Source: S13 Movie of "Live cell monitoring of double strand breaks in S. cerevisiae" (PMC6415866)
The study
The authors use fluorescently tagged repair and checkpoint proteins in living budding yeast to follow site-specific DNA double-strand breaks, and ask how several breaks in one nucleus are arranged over time and what that arrangement depends on.

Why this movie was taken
It is one of a set of short time courses of strain VE290, which has wild-type RAD52 and three cut sites for the HO endonuclease, on chromosomes 2, 3 and 6. Galactose switches on HO; filming was done 3 h after induction. Green is Ddc2-GFP, a DNA damage checkpoint protein (yeast homolog of ATRIP) known to localize to broken DNA, so it serves as a marker of breaks. Spinning disk confocal; z-stacks at 0.5 µm spacing, presented as maximum projections. Single panel. The printed clock runs from 00:00 to 08:00, apparently min:s, over 33 frames (about 15 s apart). Scale bar 5 µm.

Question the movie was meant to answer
In a cell with three induced breaks, what do the number, position and brightness of Ddc2-GFP signals do over several minutes?

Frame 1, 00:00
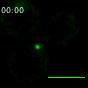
This yeast cell is answering HO endonuclease, which galactose switched on three hours ago and which can cut chromosomes 2, 3 and 6 at one site each. From other work, nucleases then chew back the 5′ strand at each broken end, RPA coats the exposed single strand, and Ddc2 binds RPA, bringing the checkpoint kinase Mec1 (PMC6692047). Active Mec1 holds the cell cycle while Rad52-dependent repair is attempted, but recruitment alone does not switch the kinase on. Many Ddc2-GFP molecules on one long resected tract make a focus, so the focus reports resected DNA loaded with the sensor, not the cut itself or kinase activity.

The damage sensor is already in place at the start: Ddc2 is concentrated in one compact focus near the edge of a faintly outlined cell, with little signal elsewhere in that cell. A neighbouring cell shows only a diffuse haze, perhaps unbound or out-of-focus Ddc2.

The focus is about 0.5 µm wide at half its height, close to what the microscope can resolve, so it could be one break or several. Broken ends may have gathered into a shared cluster; equally, some sites may be uncut or not yet resected, or the projection may stack breaks lying at different depths. The coming minutes test this: a stable cluster should stay single, whereas loosely associated or merely overlapping breaks should separate.

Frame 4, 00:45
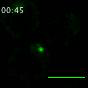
The resected DNA is moving as a unit while Ddc2 stays loaded on it. The focus hardly shifts in the first 15 s, then travels about 0.6 µm, mostly in the last 30 s, and remains compact and about as bright. The neighbouring cell's haze does not shift the same way, so drift of the whole field is an unlikely cause.

The step probably reflects thermal and ATP-dependent jostling of tethered chromatin. In other yeast work, Mec1 checkpoint signalling and Rad51 make broken sites explore more of the nucleus, which helps homology search. Movement of the whole nucleus would look similar, since no nuclear marker is shown.

A faint Ddc2 haze now trails on the side the focus left, perhaps unbound nuclear protein or a weakly loaded second break. A fainter shoulder appeared on the opposite side at 00:15 and did not persist, so neither is yet a separation. Continued unity mildly favours a cluster, but a single resected break would behave the same.

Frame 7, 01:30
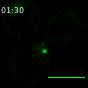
Most of the Ddc2 stays on one resected tract or cluster, but the cell may hold other, more lightly loaded breaks. At 01:00 two faint Ddc2-GFP spots lie about 1 µm from the main focus, at 01:15 only a blurred shoulder adjoins it, and by 01:30 one faint spot is again about 1 µm away. That spacing would fit within a single yeast nucleus, roughly 2 µm across.

Three signals at 01:00 match the three HO sites, but the weak ones are near background and inconstant, so this is not a count. Less resected breaks, which recruit less RPA and Ddc2, could approach and leave the main focus, or merely overlap it in projection. Patchy nuclear Ddc2 would also look similar. My earlier lean toward one stable cluster is therefore weaker.

The main focus is about as bright as before, so its loading looks steady. It makes small moves before a step of nearly 0.5 µm in the last 15 s, consistent with irregular chromatin motion, although rotation of the nucleus could contribute.

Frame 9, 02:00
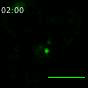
A second, lightly loaded break now looks more plausible, because one weak Ddc2-GFP spot stays visible at 01:30, 01:45 and 02:00 while keeping about 0.9 to 1.2 µm from the main focus. Over those 30 s it travels roughly 0.9 µm, whereas the main focus creeps about 0.3 µm in the same general direction. If the spot is a break, its chromatin is not rigidly joined to the main one. The shared direction could come from the nucleus shifting or rotating, with local chromatin motion added. The main focus has also come about 1.3 µm since the start, more than half a nuclear diameter and largely one way, while the neighbouring cell's haze stays in place, so movement of the nucleus itself is a fair guess.

At 02:00 a third weak signal appears about 1 µm from the main focus on another side, again allowing three signals within one nucleus. It is close to background, as at 01:00, so three separate breaks remain a guess.

The main focus still holds most of the Ddc2 and is as compact and nearly as bright as before, so the weak spots appear without measurable loss of loading at the main site.

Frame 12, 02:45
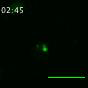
The cell now looks more likely to carry three Ddc2-loaded sites that can change their spacing within seconds, rather than one fixed cluster. The weak Ddc2-GFP spot followed since 01:30 stays about 1.1 µm from the main focus through 02:15, when all three signals are visible together. By 02:30 it is gone from there and faint signal lies 0.5 to 0.7 µm from the main focus, and at 02:45 a weak lobe nearly touches it. Probably this is the same break moving closer, although a 15 s gap leaves its identity uncertain.

The other weak spot, which I called close to background, recurs about 1 µm away, nearly lost at 02:30 but clearer at 02:45. Its persistence favours a third break, probably less resected, over random flicker.

The main focus shifts only about 0.3 µm, so its movement alone cannot explain the approach; chromatin motion could, as could nuclear rotation shortening the projected distance. Touching in projection is not yet clustering. The main focus stays compact and bright, so its Ddc2 loading is not visibly changed by the approach.

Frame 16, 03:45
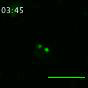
The cell now shows two clearly resolved Ddc2-loaded sites, so this part of its damaged DNA is not locked into one cluster. The lobe that nearly touched the main focus at 02:45, about 0.5 µm away, separates steadily to roughly 0.9 µm by 03:15, then levels off near 1 µm. The main focus moves only about 0.2 µm, so the weaker site does most of the travelling. The approach I described was therefore brief contact or overlap in projection. Tethered chromatin exploring the nucleus would behave this way, though nuclear rotation could contribute.

The weaker focus is also brighter by 03:45. The third spot is barely visible at 03:00 and not distinguishable afterward, while the weaker focus ends close to its former position. By 03:45 the weaker focus holds about as much signal as the two weak sites together did at 02:45, as expected if two lightly loaded breaks have met and pooled their signal; alternatively, one site gained Ddc2 or came into better focus while the other faded. The main focus reads about a tenth lower than before, but the neighbouring lobe has just moved out of its blur, so this is not good evidence of Ddc2 loss.

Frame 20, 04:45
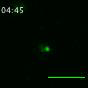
The weaker Ddc2-loaded site has moved back toward the main one and lost its compact form, so the separation seen by 03:45 did not last. The two Ddc2-GFP foci stay about 1 µm apart through 04:15, then close to roughly 0.6 µm by 04:30. The main focus shifts only about 0.1 to 0.2 µm between frames, so again the weaker site does most of the travelling, consistent with chromatin exploring on a tether, although nuclear rotation remains possible.

The weaker focus is still compact at 04:00, begins to spread at 04:15 and is a diffuse patch by 04:45, extended beside the main focus and faintly divided into two lobes about 0.5 µm apart. Its peak falls as it broadens, but the total Ddc2-GFP signal in the nuclear region does not, so the protein is being spread out rather than lost. Two lightly loaded breaks that had briefly pooled their signal may be separating; motion during the z-stack or a change in focus could also spread a single one. The main focus does not clearly brighten beyond its earlier level, so nothing shows that the weaker break has joined it.

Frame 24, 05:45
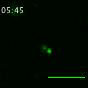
The weaker signal keeps its Ddc2 and draws together into a distinct focus again, so the diffuse patch at 04:45 was not lasting release. At 05:00 three signals can be made out: the main focus, a compact Ddc2-GFP spot about 0.7 µm from it, and a fainter one about 1.1 µm from it and roughly 0.55 µm from the compact spot. By 05:15 the two weak signals are replaced by one elongated lobe lying between their positions and bridged to the main focus, and by 05:30 it is a rounded spot just under 0.8 µm away. Two weakly loaded breaks that parted by 05:00 may have met and overlapped again, which would revive the third site lost from view after 03:00, but a single site moving during the z-stack would look similar.

From 05:15 to 05:45 the spacing holds, while both sites shift about 0.25 µm in the same direction. Shared motion of this kind probably reflects movement of the whole nucleus, although a loose chromatin link is possible. The main focus shows no clear loss or gain of Ddc2, so its loading appears steady and there is no sign of fusion.

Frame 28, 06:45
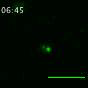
The two Ddc2-loaded sites make another brief excursion apart and back, still without merging. Their spacing grows from about 0.8 µm to 1.0 µm by 06:15, then falls to roughly 0.7 µm by 06:45, so the steady spacing seen earlier was only a pause. The weaker site does the separating; the main focus moves almost as far, about 0.3 µm, but mostly sideways, so the line joining them also turns by 15 to 20°. In the last 15 s both sites move inward. Repeated outward and inward swings within about 1 µm suggest tethered chromatin confined to one nucleus; nuclear rotation could produce part of the change.

The weaker focus is compact at 06:15 and small and faint by 06:45, when a low Ddc2-GFP haze surrounds and links both foci. The haze may be unbound Ddc2 in the nucleus, or a third lightly loaded break out of focus; no third spot is resolved here. Similar dimming reversed earlier, so this is not yet Ddc2 loss. The main focus stays bright, suggesting that its resected DNA remains loaded.

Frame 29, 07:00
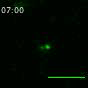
The main Ddc2-loaded site swings past the weaker one rather than away from it: the spacing stays near 0.7 to 0.75 µm, but the line joining them turns by roughly 30° in 15 s. The main focus moves about 0.3 µm, mostly across that line. The weaker one moves about 0.2 µm, mostly along it, away from the main site, and only slightly the opposite way across. Nearly all of the turn therefore comes from the main site. Rotation of the nucleus about a point near the weaker site could do this, but so could a single tethered break taking one large step, and one interval cannot decide. This time the main site moves further, so the weaker site is not always the more mobile one.

The weaker focus is slightly clearer and still separate, so its faintness at 06:45 was not progressive Ddc2 loss. The low Ddc2-GFP haze now lies mostly to one side of the pair, where the main focus has moved away. It could be unbound nuclear Ddc2 or an unresolved third break. The main focus remains strongly loaded.

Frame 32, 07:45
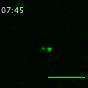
The main Ddc2-loaded site swings part of the way back and then moves together with the weaker one, without joining it. By 07:15 the main focus has shifted about 0.15 µm, undoing some 13° of the turn seen at 07:00, while the weaker one hardly moves. Both then step roughly 0.2 µm in the same direction by 07:30, and almost stop by 07:45. Their spacing creeps up from about 0.75 to 0.85 µm over the whole interval, and the joining line turns little after 07:15. A swing that reverses within seconds fits a site on a tether. A common step followed by a common pause probably means that the nucleus carried both sites, although a loose chromatin link could do the same.

Each site keeps its Ddc2: the main focus stays bright and the weaker one stays compact, so loading looks steady at both. The one-sided haze at 07:00 does not persist there, which favours unbound or out-of-focus Ddc2 over a fixed third break. A faint tail beside the weaker focus at 07:45 is too close to background to count as another site.

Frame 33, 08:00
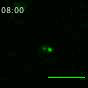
The two Ddc2-loaded sites end the movie still separate, with only a small change in the last 15 s. The weaker focus shifts about 0.15 µm toward the main one, which moves under 0.1 µm, so their spacing falls from about 0.85 to 0.75 µm. That is within the range of earlier swings and does not show pairing. The weaker focus is also dimmer and sits in a broader Ddc2-GFP haze, and the faint tail beside it at 07:45 is no longer distinct. Similar blurring reversed before, so motion or a focus change is more likely than Ddc2 release.

Over eight minutes, the main site stays strongly loaded while the weaker one repeatedly approaches and leaves within about 1.2 µm, without a lasting merger. This suggests breaks on tethered chromatin in one nucleus, with nuclear rotation adding to the motion. The main focus could still contain two clustered breaks, or the third could be uncut or too lightly loaded to resolve; Ddc2 alone cannot decide.

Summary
HO can cut three chromosomes in this cell. From other work, nucleases resect broken ends, RPA coats the single strand, and Ddc2 binds RPA with the Mec1 kinase (PMC6692047), so a Ddc2-GFP focus marks resected DNA carrying the checkpoint sensor; it does not report kinase activity. At 00:00 the cell shows one compact focus, which travels about 1.3 µm in the first two minutes and then stays within about 0.7 µm. Weak additional signals appear about 1 µm away from 01:00, with three visible at 01:00, 02:00, 02:15 and 02:45. A weaker site nearly touches the main one at 02:45, separates to about 1 µm by 03:45, closes to about 0.6 µm and spreads by 04:45. At 05:00 the weak signal is briefly two spots, and from 05:30 one again. It swings out to 1.0 µm at 06:15 and back to 0.7 µm by 06:45. The main focus then swings past it by 07:00 and partly back, both step together by 07:30, and they end 0.75 µm apart. The motion fits tethered chromatin in one nucleus, probably with some nuclear movement; no lasting fusion or Ddc2 release is visible.

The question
The movie answers this partly. The number of resolved Ddc2-GFP signals varies: one at 00:00, up to three between 01:00 and 02:45 (the extra ones weak) and again at 05:00, otherwise mostly two from 03:15. Their spacing fluctuates between about 0.5 and 1.2 µm, with approach at 02:45, separation at 03:45 and 06:15, and no lasting merger by 08:00. The main focus stays within about 12% of its mean brightness throughout. The weaker one rises from about a fifth of the main signal at 02:00 to a little over half by 04:00, then spreads and recovers, while total signal in the nuclear region stays roughly level, so most changes look like redistribution, overlap or focus. In another movie of the same strain, two neighbouring foci become one by about 03:00 and remain so to its end at 09:30, so lasting merger can be seen with this marker; it did not happen between the resolved sites here. The signals cannot be assigned to chromosomes, and a projection cannot separate true contact from overlap. Clustering of two breaks in the main focus remains possible but unproven.

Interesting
First, Ddc2 loading is unequal throughout, though less so after 03:45. The main focus may hold two clustered breaks, or one break cut earlier and resected further. Its compactness does not help, because in other yeast work Rad52 foci from one and from two breaks are both smaller than a light microscope resolves (PMC7924958). I am confident of the inequality but not its cause. Differently marked operator arrays beside each HO site, with cutting and resection assays, would distinguish these.

Second, the sites come within about 0.5 µm at 02:45 yet separate within a minute, and the two weak sites may have met by 03:45, parted by 05:00 and met again. The weaker focus at 03:45 is about as bright as the two weak ones together were, which fits pooling. Chance encounters may be too brief to form a cluster, or some foci could be separated ends of one break. Similar broken sites in yeast roam a radius of about 1 µm (PMC12325611), so such meetings are expected. I am moderately sure of the separation, less of contact. Three-dimensional imaging with arrays flanking each break, compared in rad52 and rad51 mutants, would test this.

Third, the line joining the pair turns about 30° between 06:45 and 07:00, almost entirely because the main focus moves, and about 13° of that is undone by 07:15 before both sites step together by 07:30. A tethered break may have made one large swing, or the nucleus may have rocked and then carried both sites. This is tentative; nuclear pore and spindle pole body markers, plus an undamaged locus, would show whole-nucleus motion.

